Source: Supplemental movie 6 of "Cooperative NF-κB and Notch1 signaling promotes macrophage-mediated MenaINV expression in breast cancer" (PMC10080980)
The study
The authors ask how contact with macrophages changes expression of MenaINV, an isoform of an actin regulatory protein, in breast cancer cells, and examine the NF-κB and Notch1 signalling pathways in cultured cells and mouse tumours.

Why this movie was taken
It is one of a set comparing control, TNFα, Jagged1 (a Notch1 ligand) and TNFα plus Jagged1. It shows a representative 6DT1 mouse breast cancer cell stably expressing GFP-p65 (green), a fusion that reports where the NF-κB transcription factor p65 is in the cell; its presence in the nucleus is read as pathway activity. Cells were serum starved overnight. One image was taken before treatment, then 10 ng/ml TNFα was added; after 10 min of imaging it was washed out and replaced with minimal medium. Live epifluorescence, 40× objective, 37 °C, single panel, about one image every 2.5 min for a stated 240 min; the file has 86 frames, so exact frame times are unsure. No clock or scale bar is visible in the frames checked.

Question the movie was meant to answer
How, if at all, does the distribution of GFP-p65 between cytoplasm and nucleus change over time under this treatment?

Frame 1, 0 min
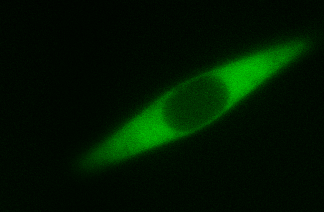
The NF-κB pathway in this serum-starved 6DT1 breast cancer cell is at rest: GFP-p65 fills the cytoplasm on both sides of the nucleus and the thin rim around it, while the nucleus itself stands out as a dim oval. From other work, IκB proteins bind p65 dimers, mask their nuclear import signal and, in the case of IκBα, carry out any that leak in, so resting p65 shuttles but stays mostly cytoplasmic. The faint nuclear signal could be that small shuttling pool, though epifluorescence also collects light from cytoplasm above and below the nucleus.

The cell is spindle-shaped, tapering at two opposite ends, and the reporter is smooth throughout the cytoplasm, as expected for a soluble protein.

TNFα is about to test this restraint. Normally it binds TNF receptor 1 and activates the IKK complex, which phosphorylates IκBα for proteasomal destruction, freeing p65 to enter the nucleus within minutes to tens of minutes. There p65 induces new IκBα, which can return it to the cytoplasm, sometimes in repeated cycles. Because the TNFα is washed out after about 10 min, the movie asks whether a brief pulse moves p65, and how long it stays.

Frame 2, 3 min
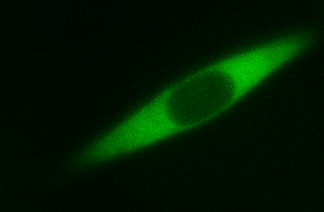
GFP-p65 is still held in the cytoplasm about one image after TNFα was probably added. The nucleus remains as dim against the cytoplasm as before, with no brightening inside it and no thinning of the cytoplasmic pool on either side. The cell keeps its spindle shape, and its small shift with the nucleus could be slight movement or a stage shift after the medium was handled.

This lag does not mean the receptor is silent. In other cells, TNF receptor complexes assemble and IKK becomes active within the first minutes, but p65 cannot accumulate in the nucleus until enough IκBα has been phosphorylated, ubiquitinated and degraded. Those upstream steps may already be running here, but this reporter cannot see them; it registers only where p65 is. So the frame shows that import has not yet visibly overtaken retention and export.

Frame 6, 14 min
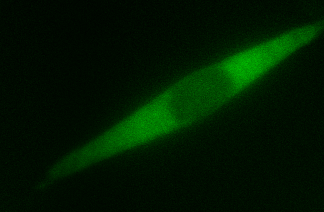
P65 is beginning to enter the nucleus, so import is starting to outpace retention and export. The nuclear GFP-p65 signal rises slightly by about 8 to 11 min, while the nuclear edge is still crisp, and is clearly higher at 14 min, although the cytoplasm on both sides remains brighter. Part of the last step is probably optical: the cell's thin tips sharpen as the nuclear border blurs, suggesting that focus dropped toward the substrate around the washout, which would add cytoplasmic light over the nucleus. The earlier, smaller rise is the safer evidence, and the longer-looking tips need not mean that the cell extended.

Probably IKK has now marked enough IκBα for degradation to expose the import signal on some p65 dimers, which importins then carry through the nuclear pores. Removing TNFα should not stop this at once, since bound receptors and active IKK can outlast the free ligand, and freed p65 stays importable until new IκBα is made.

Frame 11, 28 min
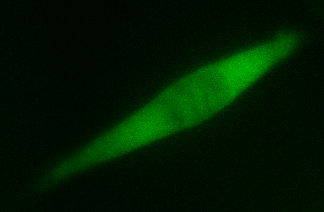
GFP-p65 keeps accumulating in the nucleus well after the TNFα was probably washed out, so the brief pulse has set off signalling that outlasts the free ligand. The nucleus brightens from about 17 min, fastest up to about 23 min, and by 28 min reaches roughly four fifths of the cytoplasm on one side, though the pool on the other side is still clearly brighter. From about 20 min, dark patches emerge inside the nucleus. These are probably nucleoli, which exclude p65 and show up as the nucleoplasm around them fills. That places much of the signal inside the nucleus, and the rise continues even as the cell's tips blur again, so the focus drop suspected at 14 min cannot explain it.

Import is probably outpacing export because IκBα is being degraded faster than it is replaced. The cytoplasm beside the nucleus is about a tenth dimmer than at 11 min. Some p65 leaving it would do that, but the loss came in one step with the focus drop and has not deepened since, so its size is uncertain. Most of the cytoplasmic signal remains, so much of the p65 is probably still bound to IκB proteins. One tip also appears to retract gradually, although blur makes its true end uncertain.

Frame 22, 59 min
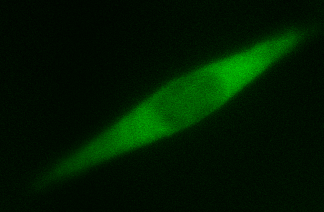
GFP-p65 is now leaving the nucleus, so export and retention have overtaken import about half an hour after the nuclear signal neared its high point. The nucleus holds roughly its raised level through about 34 to 40 min, then dims gradually, most clearly from 48 to 59 min, when it again stands out as a darker oval. The cytoplasm beside it stays bright or brightens slightly, so bleaching alone cannot explain the change. A sharper nuclear border could reflect some refocusing, but the presumed nucleoli also lose contrast, as expected if the nucleoplasm around them is emptying.

This delay fits the negative feedback known from other cells: nuclear p65 induces new IκBα, which enters the nucleus, removes p65 from DNA and carries it out through CRM1. With TNFα gone, IKK activity is probably falling too, letting the new IκBα survive. The movie does not show IκBα itself. The tip retraction suspected earlier has not progressed.

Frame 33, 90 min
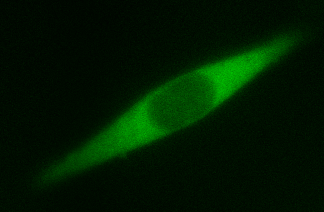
The cell is about halfway through re-establishing cytoplasmic retention of p65, and no second wave of import has appeared so far. Nuclear GFP-p65 dims only a little until about 73 min, then falls faster, and by 90 min a little over half of the nuclear gain has been lost. The nucleus is now evenly dim with a thin, brighter cytoplasmic rim, yet clearly brighter than before TNFα. The cytoplasm on both sides stays bright or brightens slightly, again arguing for redistribution rather than bleaching or wholesale loss of the reporter. The patch taken for a nucleolus fades too, as expected when the surrounding nucleoplasm empties.

Newly made IκBα has probably rebound a growing share of the p65, and with TNFα gone, too little IKK activity remains to destroy it. p65 may still shuttle, but export now wins. The nucleus keeps its length but has moved toward one arm of the cell by about a seventh of that length, perhaps through cytoskeletal repositioning; this need not be an NF-κB effect.

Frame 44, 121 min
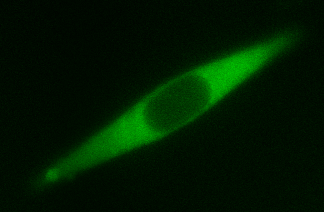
The cell is still clearing GFP-p65 from its nucleus, and the return that was about half done at 90 min now nears completion. Nuclear signal falls quickly to about 102 min, pauses until about 116 min, then drops again by 121 min, while the cytoplasm on both sides stays as bright. At 121 min the nucleus is a dark, evenly filled oval inside a distinct cytoplasmic rim, only slightly brighter than before TNFα. Because the cytoplasm does not dim with it, real export explains this better than bleaching.

Resynthesised IκBα probably now holds nearly all the p65. The timing agrees with human neuroblastoma cells given a single 5 min TNFα pulse, in which IκBα was lost by about 20 min and rebuilt to a peak near 125 min (PMC4935804). No second import wave has begun. In those cells continuous TNFα drives cycles averaging about 100 min, whereas brief TNFα typically gives a single wave (PMC1262712), which fits IKK having fallen quiet here.

A small round bright spot appears at one tip only at 121 min. It is probably a bleb or fold where cytoplasm is locally thicker, though a p65 cluster cannot be excluded.

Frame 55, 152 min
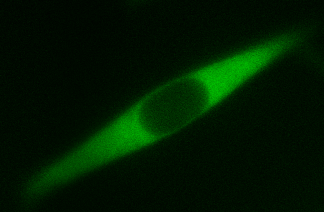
The cell finishes clearing GFP-p65 from its nucleus: nuclear signal falls by about a fifth until roughly 138 to 141 min, then stays level, while the cytoplasm on both sides remains bright. The contrast between nucleus and cytoplasm is now back to its value before TNFα, so retention and export by IκB proteins have probably settled to a resting balance. By now, roughly 140 min after the presumed washout, the absence of a second import wave strengthens the case that one brief TNFα pulse gave one transient, rather than sustained cycling. A dark nucleus shows that p65 has left, not that the transcripts and proteins it induced are gone.

From about 130 to 136 min a faint, blurred process appears beside one tip, probably the edge of a neighbouring GFP-p65-expressing cell.

At the opposite tip, the spot seen at 121 min is gone by 124 min, and a smaller one appears briefly at 147 min. This coming and going favours short-lived blebs or folds over a lasting p65 cluster. That tip ends slightly farther out, so it is probably still mobile. The nucleus looks slightly longer, perhaps through flattening or a focus change.

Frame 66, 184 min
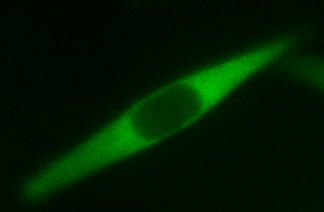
The cell keeps GFP-p65 out of its nucleus, with no second import wave about three hours after TNFα was added. The nucleus is at its darkest from about 164 to 169 min, slightly darker than before TNFα. It then brightens slightly, by about a fifth, up to 184 min, although the cytoplasm beside it does not change. That could be a small shift toward import or a little more cytoplasm above and below the nucleus. It is far too small to count as a wave, so IκBα-mediated retention and export probably still dominate.

The neighbouring cell beside one end becomes broader and clearer from about 169 to 184 min as it extends or moves in. It is blurred, so contact cannot be judged and its dimness need not mean low expression. Its approach coincides with the slight nuclear brightening, which alone does not show that one causes the other.

The opposite tip extends and becomes brighter and blunter, with small bright spots at 178 min that are gone by 181 min. The nucleus also creeps toward this tip, away from the neighbour, so the cell is probably shifting slowly in that direction. Such brief spots again suit membrane folds or blebs.

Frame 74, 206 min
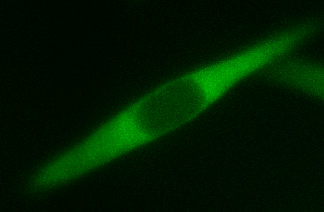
The cell still retains most GFP-p65 in its cytoplasm, but it is now changing shape and perhaps reversing its slow drift. The arm nearest the neighbour narrows and lengthens, most clearly from about 198 min, while the opposite tip draws in slightly and the nucleus, which had been creeping toward that tip, shifts back toward the lengthening arm by 203 to 206 min. Actin-driven protrusion at one end with contraction at the other would produce this, though actin is not labelled and focus affects how far the faint tips seem to reach. The neighbour also extends farther alongside this arm; touching or overlap cannot be resolved.

The nucleus brightens by about a fifth to a quarter by 200 to 203 min and stays near that level, while the cytoplasm beside it does not brighten overall. The nuclear border stays about as crisp, so focus is not an obvious cause. A small leak of p65 into the nucleus and extra cytoplasm above and below it during the shape change are both possible. This is not yet a second import wave: the cytoplasm remains about three times brighter, which suggests that IκB-mediated retention still dominates.

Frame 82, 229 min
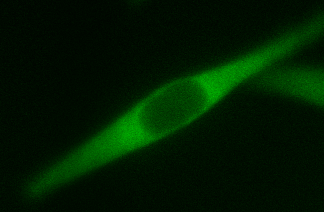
The cell is stretching along its long axis while still holding most GFP-p65 out of its nucleus. The arm nearest the neighbour narrows and lengthens past the field edge by about 209 to 212 min, so its full length can no longer be followed. The opposite tip reaches slightly farther out again, which weakens my suggestion at 206 min of contraction there: the cell is elongating at least at one end, with little net movement of the nucleus. Probably the leading tip protrudes and pulls while the other stays anchored by adhesions, which this reporter does not show. The stretched arm dims as it thins, as expected from less cytoplasm in the light path, so this need not mean p65 loss.

Nuclear GFP-p65 first dips, to about 217 to 223 min, as the nucleus reaches its greatest length, then brightens by about a quarter by 229 min as the nucleus shortens. This inverse relation to nuclear length points to flattening and thickening of the nuclear region as at least part of the cause, although some p65 re-entry remains possible. Almost four hours after the brief TNFα pulse, only one clear import wave can be counted, and the nucleus is slowly growing brighter.

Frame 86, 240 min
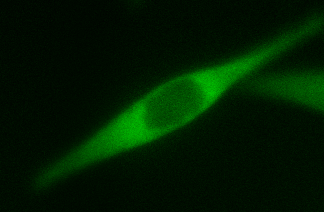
The cell ends the movie gathering its body around a nucleus that is clearly brightening, though GFP-p65 is still about twice as bright in the cytoplasm. From about 234 min both arms narrow and dim, the cytoplasm beside the nucleus brightens, and the nucleus becomes shorter and rounder. The tip away from the neighbour draws in by 240 min, so the stretching described at 229 min has given way to contraction at that end. Probably actomyosin tension or weakening adhesion lets cytoplasm flow back toward a thickening centre, though neither is labelled.

Nuclear signal rises by about a third from 229 to 240 min, against about a tenth in the cytoplasm, and its ratio to cytoplasm is back to that at 14 min. Thicker cytoplasm above and below a rounding nucleus could do this: the untreated control cell of this set, which also rounds up, reaches nearly the same ratio without TNFα. A real, late return of p65 is not excluded. The early wave differs, since it rose higher while the nucleus kept its length.

Across the movie, this cell answered a brief TNFα pulse with one partial, reversible wave of nuclear p65, consistent with IκBα feedback, followed by a late rise of unsettled cause. One cell cannot show how typical that is.

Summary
In this 6DT1 cell, NF-κB works as a shuttling system held in check by IκB proteins, as known from other cells. At rest, GFP-p65 fills the cytoplasm and the nucleus has about a quarter of the cytoplasmic brightness (0 min). After TNFα, nuclear p65 starts rising by about 8 to 11 min, keeps rising after the presumed washout and peaks at about 31 to 34 min, at roughly 0.7 of the cytoplasm, when presumed nucleoli stand out as darker patches. The rise is partial, since much p65 stays cytoplasmic. The nuclear level then falls slowly, is about half returned by 85 to 90 min and is back to its starting ratio by about 138 to 141 min. Probably TNFα-activated IKK triggers IκBα loss and p65 import, then p65-induced IκBα returns p65 to the cytoplasm while IKK falls quiet. A neighbour appears from about 130 min. From about 198 min the cell lengthens, and by 240 min it has gathered cytoplasm around its nucleus, whose signal has risen again to about half of the cytoplasmic level.

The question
GFP-p65 moves from the cytoplasm into the nucleus and back once, without ever becoming mainly nuclear. The 0, 28, 90 and 152 min frames show the cycle: excluded, partly entered, half returned, excluded again. The nucleus then brightens from about 175 min, with a dip near 220 min, and about doubles from its darkest level by 240 min. Whether this late rise is p65 re-entry or a thicker cell is not settled.

For this cell the movie answers the direction clearly and the timing approximately. The untreated 6DT1 control cell, in its own movie, shows no early wave, which supports TNFα as the trigger of the first one. It does rise late in nearly the same way, so the late rise here need not be due to TNFα. There is one cell per treatment, only one pre-treatment image, uncertain frame times, and focus changes that mix cytoplasmic light into the nuclear signal.

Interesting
1. Much of the p65 never leaves the cytoplasm at the peak. In the companion movie, a 6DT1 cell given TNFα plus Jagged1 has mainly nuclear p65 within the first few frames and again at the end, so cells of this line can go further. A brief pulse may spare part of the IκB pool here, or overexpressed GFP-p65 may exceed what the pathway can release. The partial response is fairly certain; its cause is not. Varying TNFα dose and duration in cells with tagged endogenous p65, alongside IκBα measurements, would separate these.

2. The cell elongates and then gathers up around its nucleus hours after p65 has left. This could be a late effect of NF-κB-induced genes, a response to the neighbour, or ordinary motility. The untreated control cell also narrows its arms and gathers up late, so TNFα is not needed for such a change. Untreated and IKK-inhibited cells, isolated or paired, with an actin label, would test it further.

3. The nucleus brightens late as the neighbour extends alongside. The last and largest part comes as the nucleus shortens and rounds, and the control shows a similar rise, which favours thicker cytoplasm above and below it. Yet the nucleus gains proportionally more than the cytoplasm beside it, so some p65 re-entry is possible. Confocal imaging with a nuclear marker and a freely diffusing reference protein could decide.

